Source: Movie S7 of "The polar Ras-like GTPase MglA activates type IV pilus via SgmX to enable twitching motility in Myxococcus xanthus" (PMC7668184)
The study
The authors study how type IV pili, the retractile filaments used for twitching (social) motility, are controlled at the poles of this rod-shaped bacterium. The bacterium also has a second, pilus-independent gliding (adventurous) system. They use genetics, motility assays and live microscopy.

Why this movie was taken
It films strain TM500 (called ΔBAR), which lacks three polarity genes: mglA (a small Ras-like GTPase), mglB (its GTPase-activating protein) and romR (part of its exchange factor). It is the parental strain for a genetic screen and is compared with a derivative strain filmed in a companion movie. Single panel, phase contrast, no fluorescent marker; cells appear as dark rods. According to the text, cells are on a hard agar surface, where both motility systems can be detected. One image every 1 min for 3 h; the clock is printed at bottom right in minutes (0 to 179). Scale bar, bottom left, 3 µm according to the legend.

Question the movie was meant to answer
How do cells of this strain, in groups and alone, behave on hard agar over 3 h?

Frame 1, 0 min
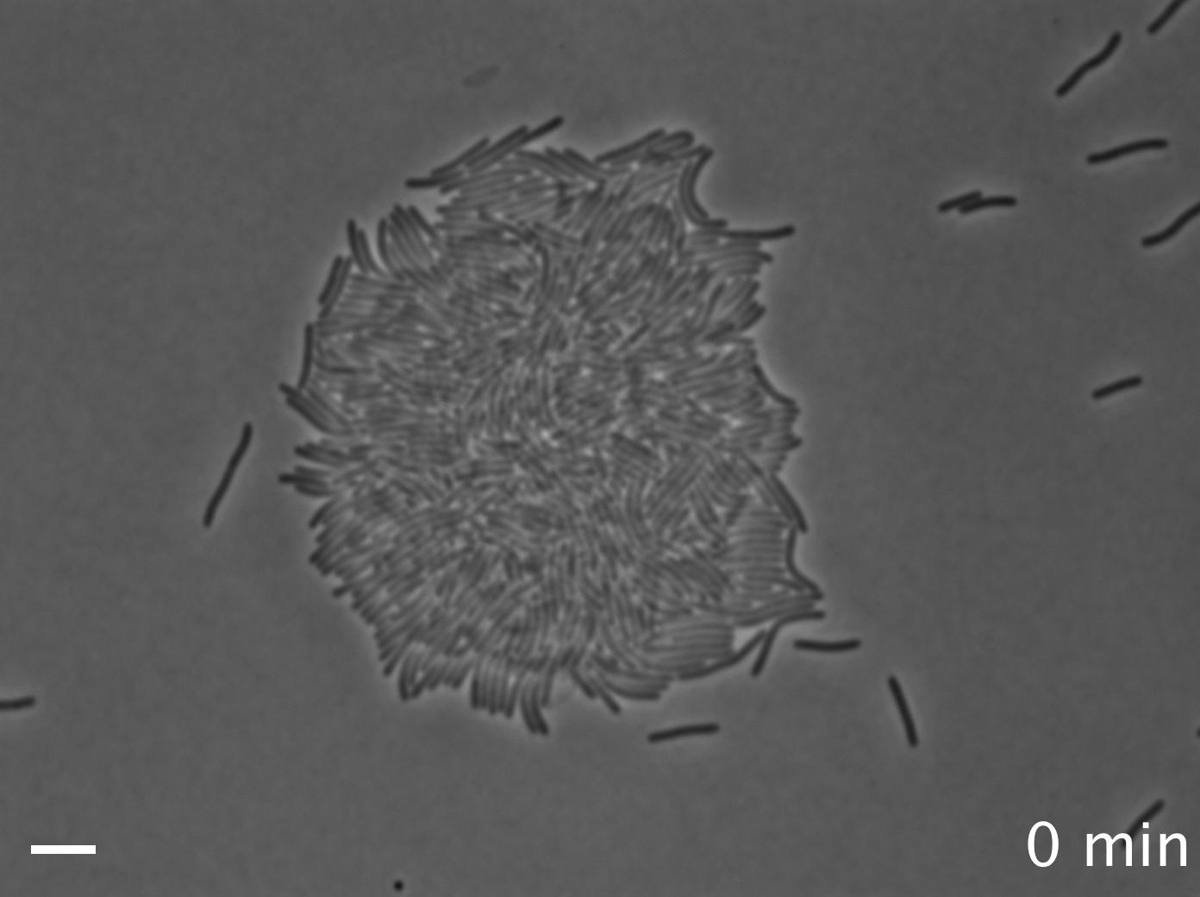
Myxococcus xanthus is a flexible rod that crawls without flagella. Its type IV pili extend from one pole, attach to the agar or to neighbours' exopolysaccharide, and retract to pull the cell forward; its gliding machinery pushes along the cell body and can move cells singly. In wild-type cells, MglA-GTP at the leading pole activates both systems, MglB removes it at the lagging pole, and RomR helps recharge it. Swapping these proteins between poles reverses the cell. This strain lacks all three, so the movie asks what movement remains when the front–rear switch is missing.

At the start, hundreds of cells sit in one compact group, apparently mostly a single layer, and about a dozen lie alone or in a small cluster outside it. Neighbours pack side by side into small aligned patches whose directions differ, so the group has no common heading. Many edge cells point outward in short bundles, while others lie bent along the margin, showing how flexible they are and how closely they hold to their neighbours. Growth in place, pilus- and polysaccharide-based cohesion, or both could have built this group. One frame cannot reveal motion, so whether any cell is moving remains open.

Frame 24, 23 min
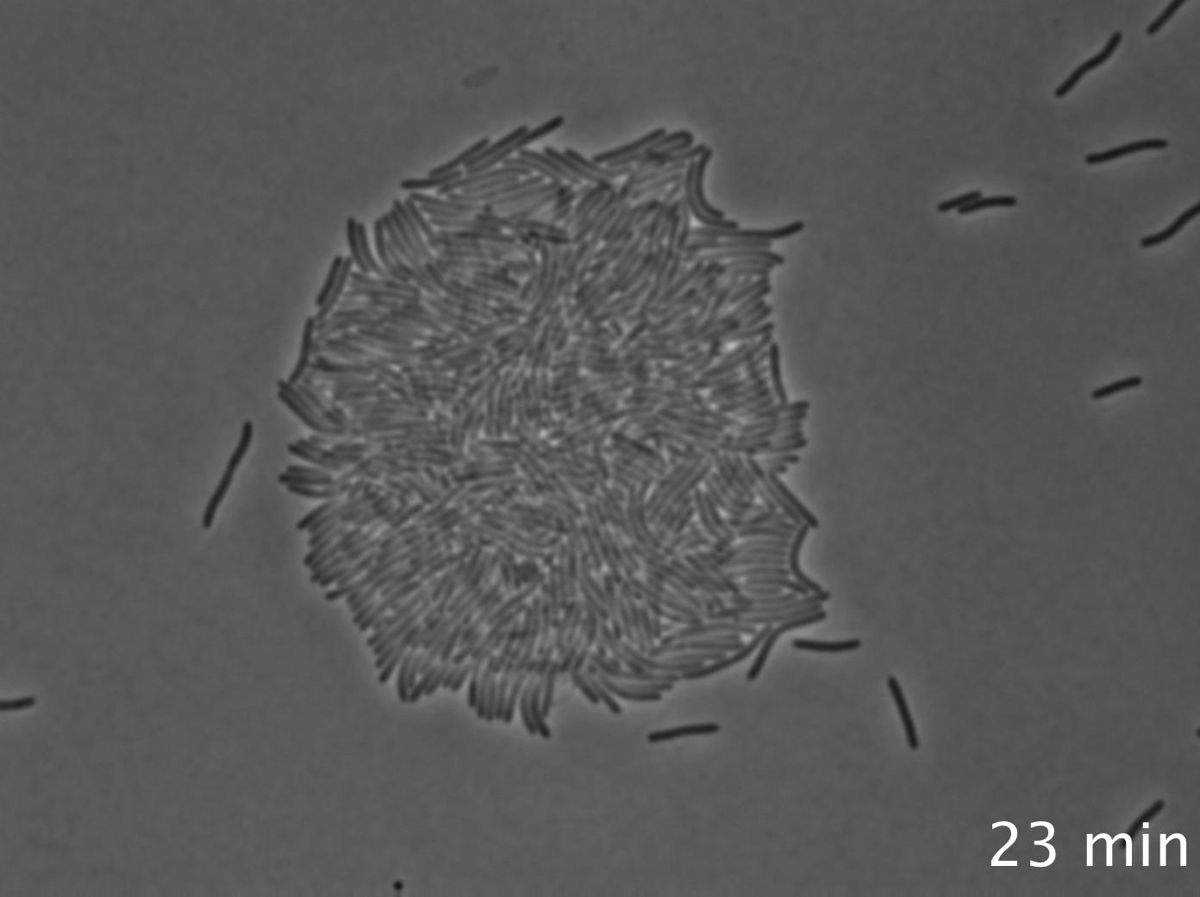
The isolated cells stay put while the group slowly rearranges and spreads. In 23 min every solitary rod, and the small cluster apart, keeps its position to within a small fraction of a cell length, so neither gliding nor pili carries single cells anywhere. That fits loss of MglA: in other work, cells lacking it show no pilus-driven single-cell movement, and only about a third still bear pili, fewer per cell and at one pole (PMC7519303).

Inside the group, aligned patches shift and reorient step by step, and cells bent along the margin change position or straighten. The group's area grows by about 4%. The margin facing most of the solitary cells advances by roughly half a micrometre and the opposite margin by about 0.3 µm, while one stretch between them hardly moves. One spot inside the group turns dark by about 11 min and persists; another, faint from the start, deepens gradually. Both are probably cells being squeezed up over their neighbours.

Elongating cells pushing on packed neighbours could explain this modest, uneven spreading. Residual pili retracting on neighbours could add to the reshuffling, because that needs contact and would spare the loners. This interval cannot separate the two.

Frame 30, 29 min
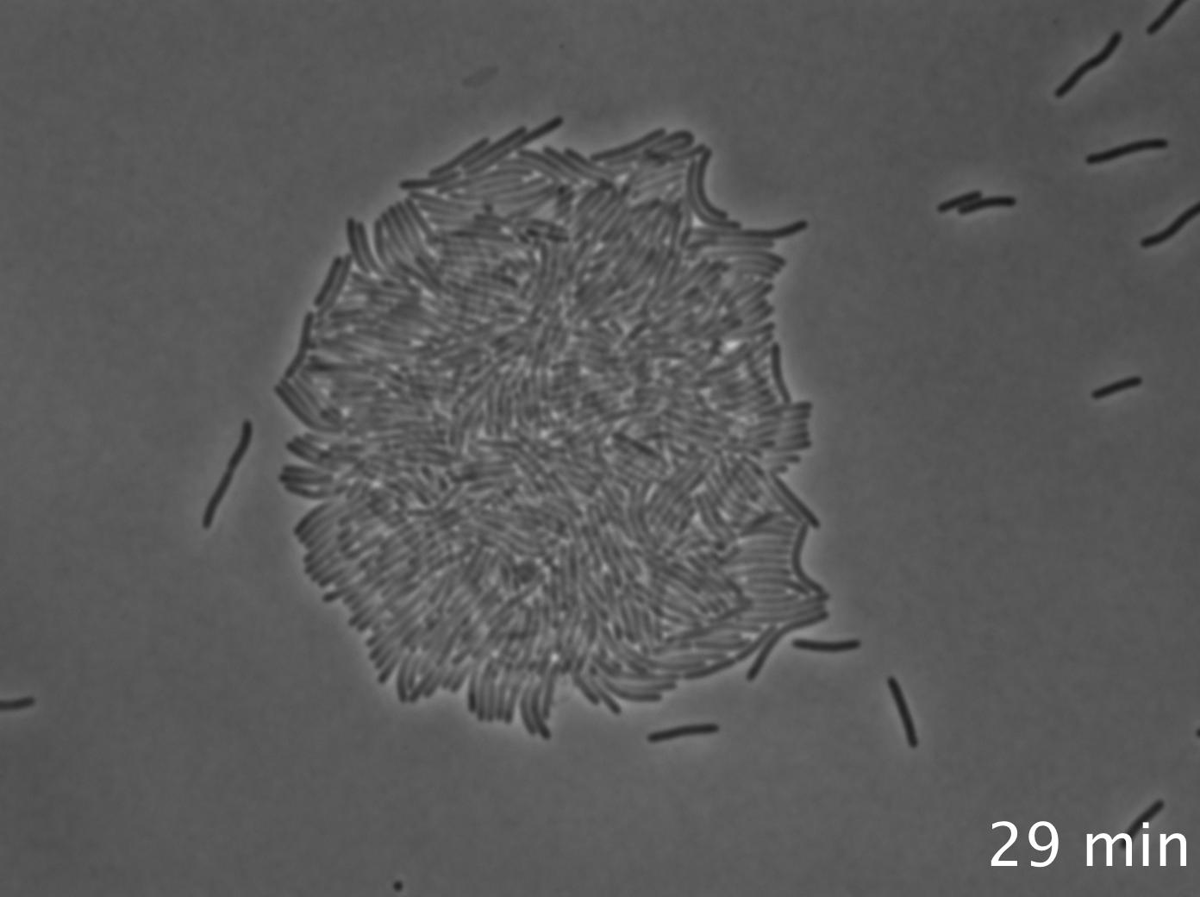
The group keeps reshuffling locally while the solitary rods remain in place, so whatever moves cells still acts only where they touch. On the margin away from most of the loners, which had been the quieter side, a patch of cells swings round and bulges outward by about a cell width, and just along the edge a marginal rod closes up against its neighbouring bundle. Near the opposite corner, cells behind the curved margin fan into a new alignment, while the outline there barely changes.

One shift goes back and forth. In a small outward-pointing bundle beside the longest loner, a protruding middle rod draws level with its neighbours at 28 min and protrudes again, by about half a cell width, at 29 min. Growth alone, with a doubling time of hours in other work, would add little length in six minutes and cannot reverse. Stress built up by elongating cells could flip packed rods between two arrangements, and a brief pull by residual pili on neighbours could do the same. The longest loner has a faint mid-cell notch that deepens gradually, probably a division site, which would mean that stationary cells are still growing.

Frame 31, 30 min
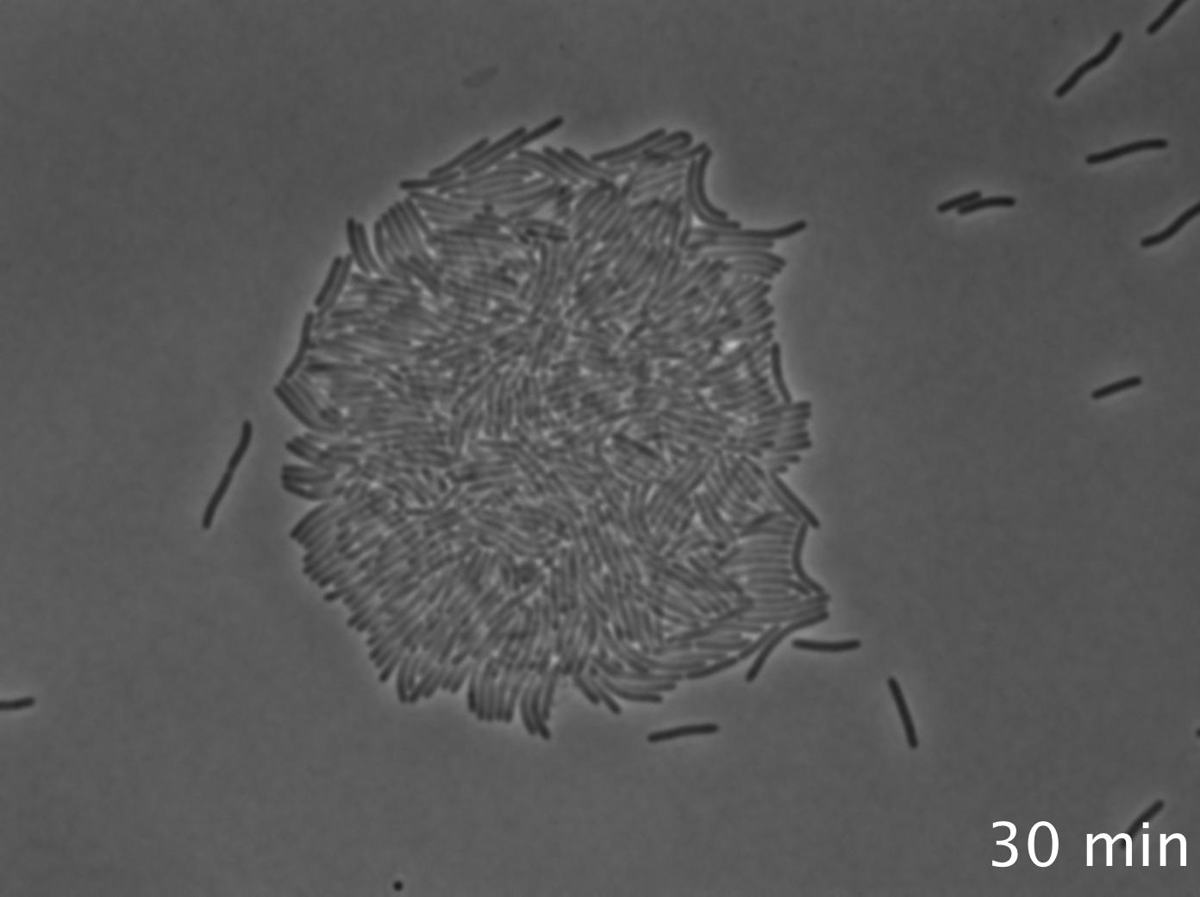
In this single minute the system barely changes, and the small shift I can see is confined to cells in contact. In the outward-pointing bundle that flickered at 28–29 min, the protruding middle rod again draws level with its neighbours, so the tips form an even row, and the lowest rod splays slightly away. The displacement is about half a cell width at most. Most of the remaining outline is unchanged, and the loners stay put, including the long one only a few cell widths away.

The bundle has now moved into, out of and back into nearly the same arrangement within three minutes, which steady elongation over so short a time cannot do. Growth could still load the stress that lets packed rods flip between two stable arrangements, or a brief pilus retraction on a neighbour could shift them; this step cannot tell which. The long loner keeps its mid-cell notch without separating, so division there remains only a probable reading.

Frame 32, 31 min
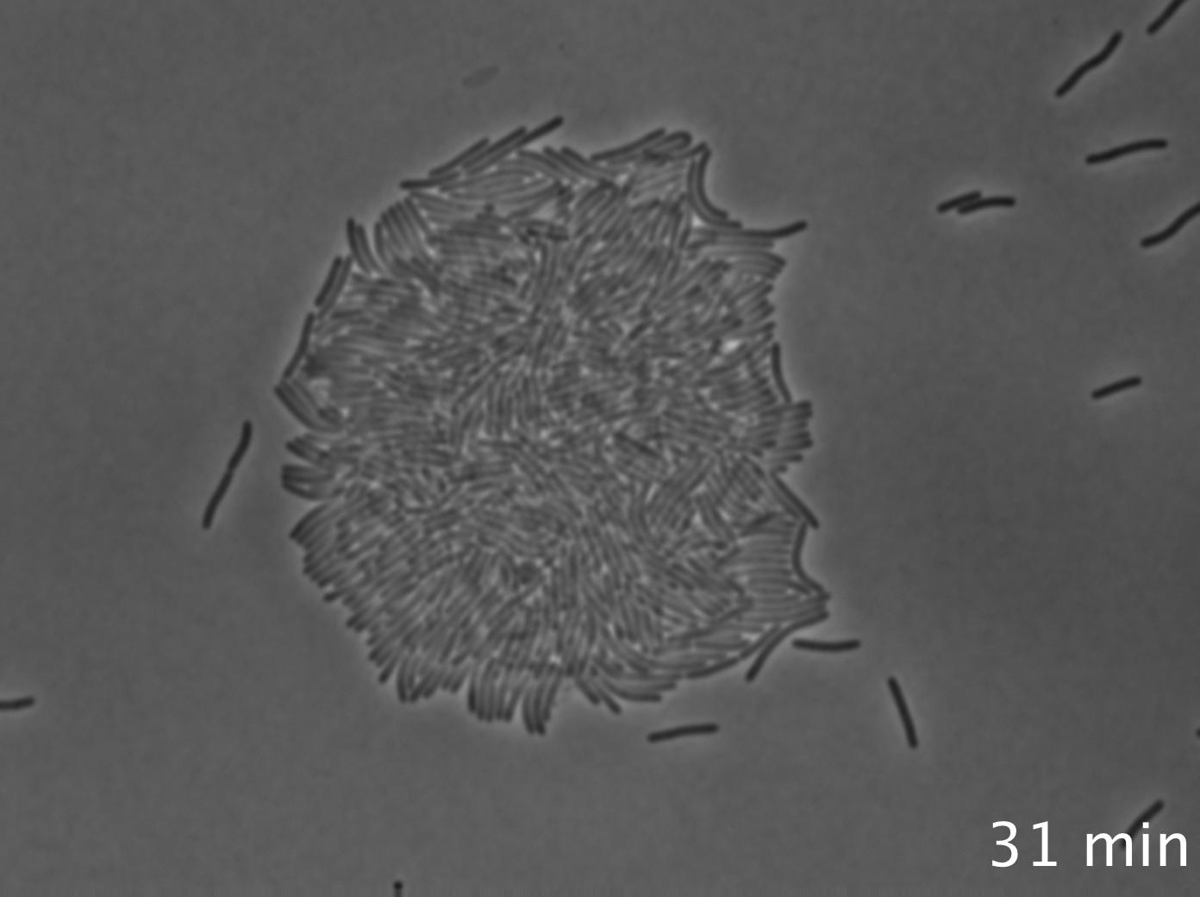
The group shifts only locally, and the clearest change is just behind the margin facing the longest loner. There, a rod that had a distinct outline gives way within this minute to a diffuse dark patch with a bright gap beside it, probably a cell tilting or riding over its neighbours. In one outward-pointing bundle on another margin, a protruding cell end swings in and the tips become more even. Slipping under growth pressure or brief pilus pulls could do either. The bundle that flickered over the previous minutes now keeps its even tips.

The longest loner does not visibly change. Its notch is no deeper than a minute ago and its outer ends have not moved, but it is more distinct than at 24 min, so it is probably a slowly closing division site. If so, cells that go nowhere are still growing and dividing, which would also help load stress in the group. The other loners stay put.

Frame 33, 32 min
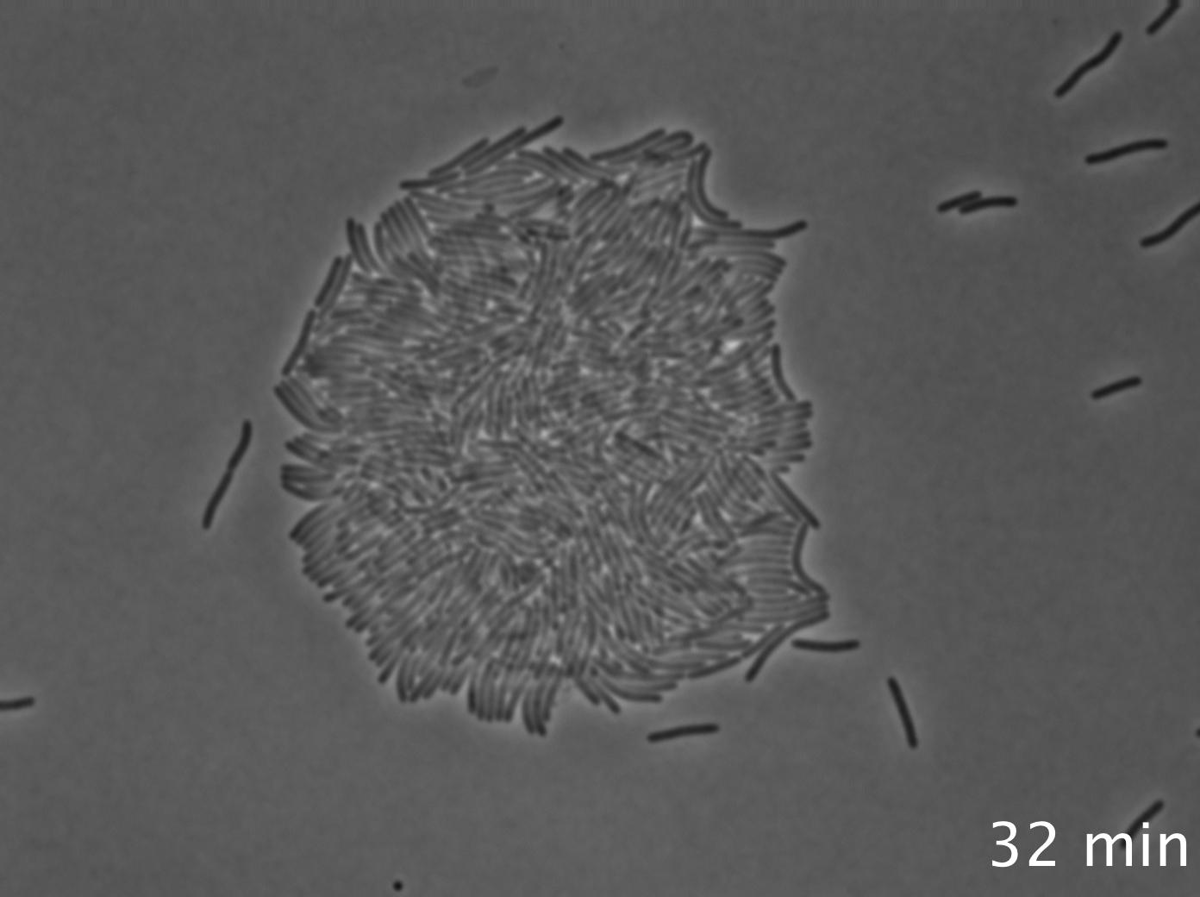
The system holds nearly still over this minute. The bent cells along the margin facing most of the loners keep their curvature, and the outward-pointing bundles between them keep their positions and tips. The solitary rods do not travel, and the two touching cells of the small cluster show no clear displacement relative to each other, so contact alone does not guarantee movement.

After the local shifts of the previous two minutes, this pause suggests that rearrangement is intermittent. Packed rods may hold through adhesion and friction while slow elongation builds stress, then slip, though sporadic pilus pulls would also leave quiet minutes. The longest loner keeps its hinge-like notch with both halves in line and touching. That supports a real constriction rather than a passing bend, but its daughters, if septation is complete, have not moved apart.

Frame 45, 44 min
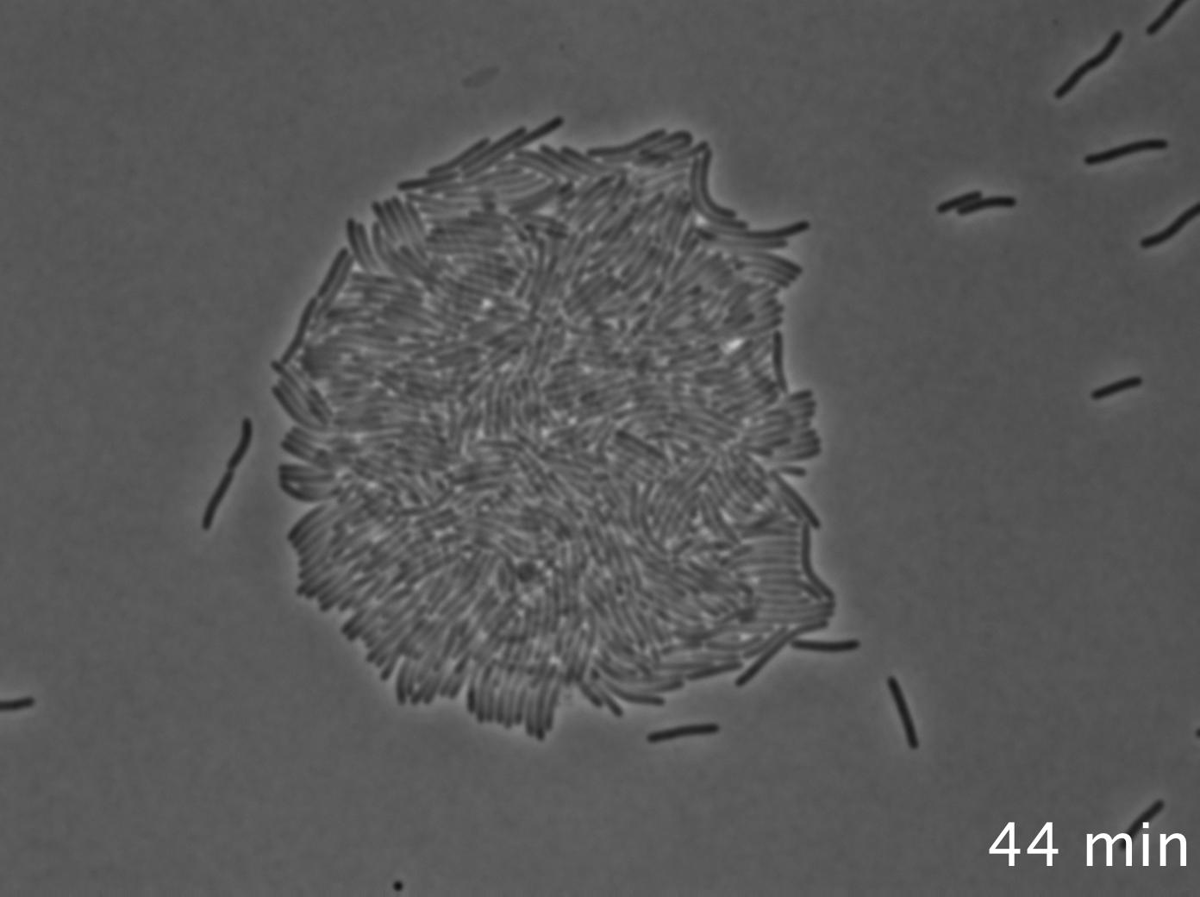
The group resumes its slow, local rearrangement after the quiet minute, again without carrying any solitary cell away. On the margin facing most of the loners, two bundles push outward by about a cell width and fan slightly, while the bent rods beside them straighten or reshape. On the opposite side, edge rods slide lengthwise along the margin, and below them a ragged row of outward-pointing cells closes into a more even bundle. These movements build up over several minutes in different directions, so there is no shared heading.

Outward bundles pressing on flexible edge cells fit growth pressure, but cells sliding past one another could also be pulling with residual pili. A rod lying against the corner of the group stays nearly fixed while neighbouring edge cells shift, so touching the group does not by itself make a cell move. The darker spot in the lower interior persists, probably cells still forced over neighbours. The notched loner's constriction deepens until about 34–40 min, although its halves remain together.

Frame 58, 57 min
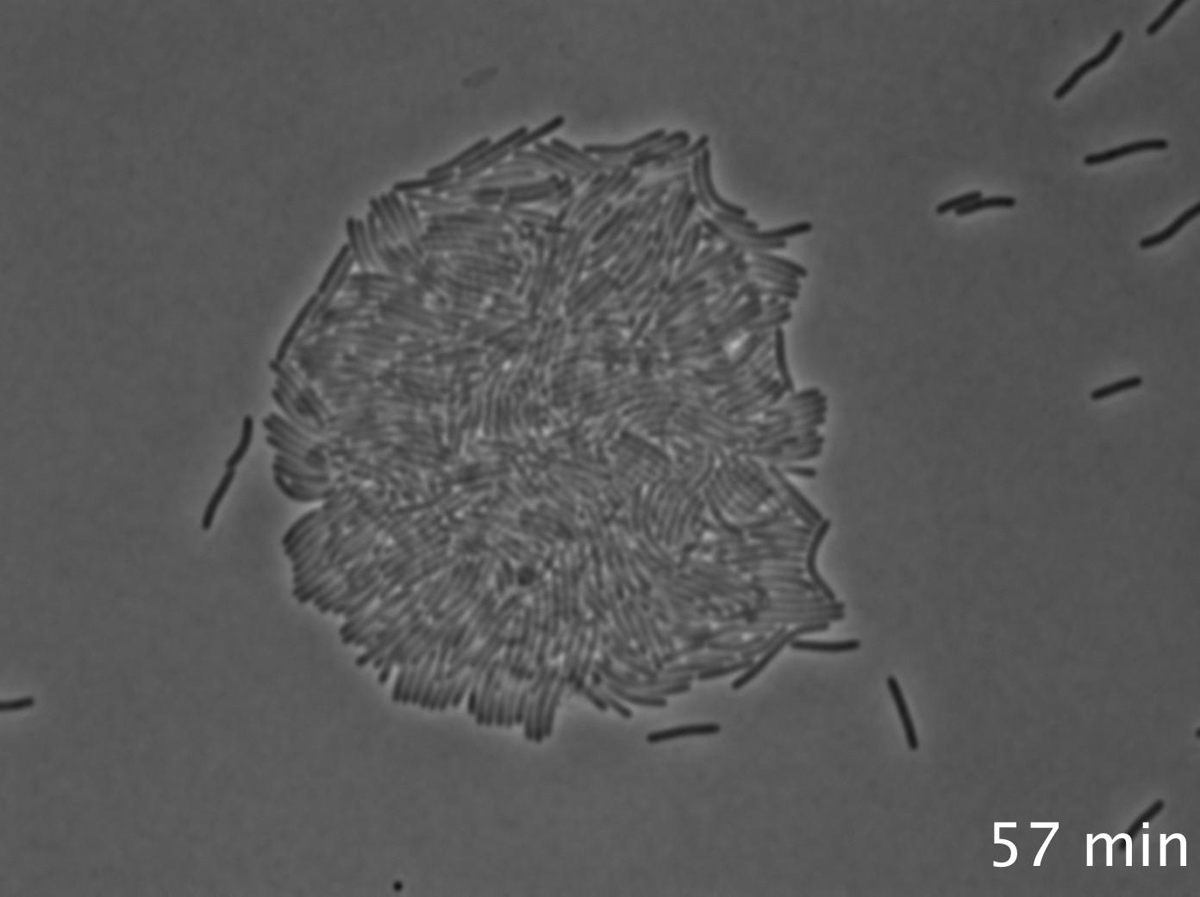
The group now spreads outward on opposite sides at once, as expected if elongating cells are raising pressure inside it. The bundles facing the notched loner advance by one to two cell widths, and the corner bundles across the group by about one, while the upper margin hardly moves. With a doubling time of several hours, known from other work, even growth over 13 min would move the edge only about half a cell width, so the extra advance is probably pressure released where packing yields. Pilus pulling between neighbours could still help redirect it.

On the side facing most of the loners, a marginal rod bows more sharply inward as the cells at its two ends push out, so it seems passively bent and held by its neighbours. Inside, darker cells become distinct in the upper part and near the centre, probably tilting or riding over others.

The solitary rods still go nowhere, and the notched loner's halves remain in contact.

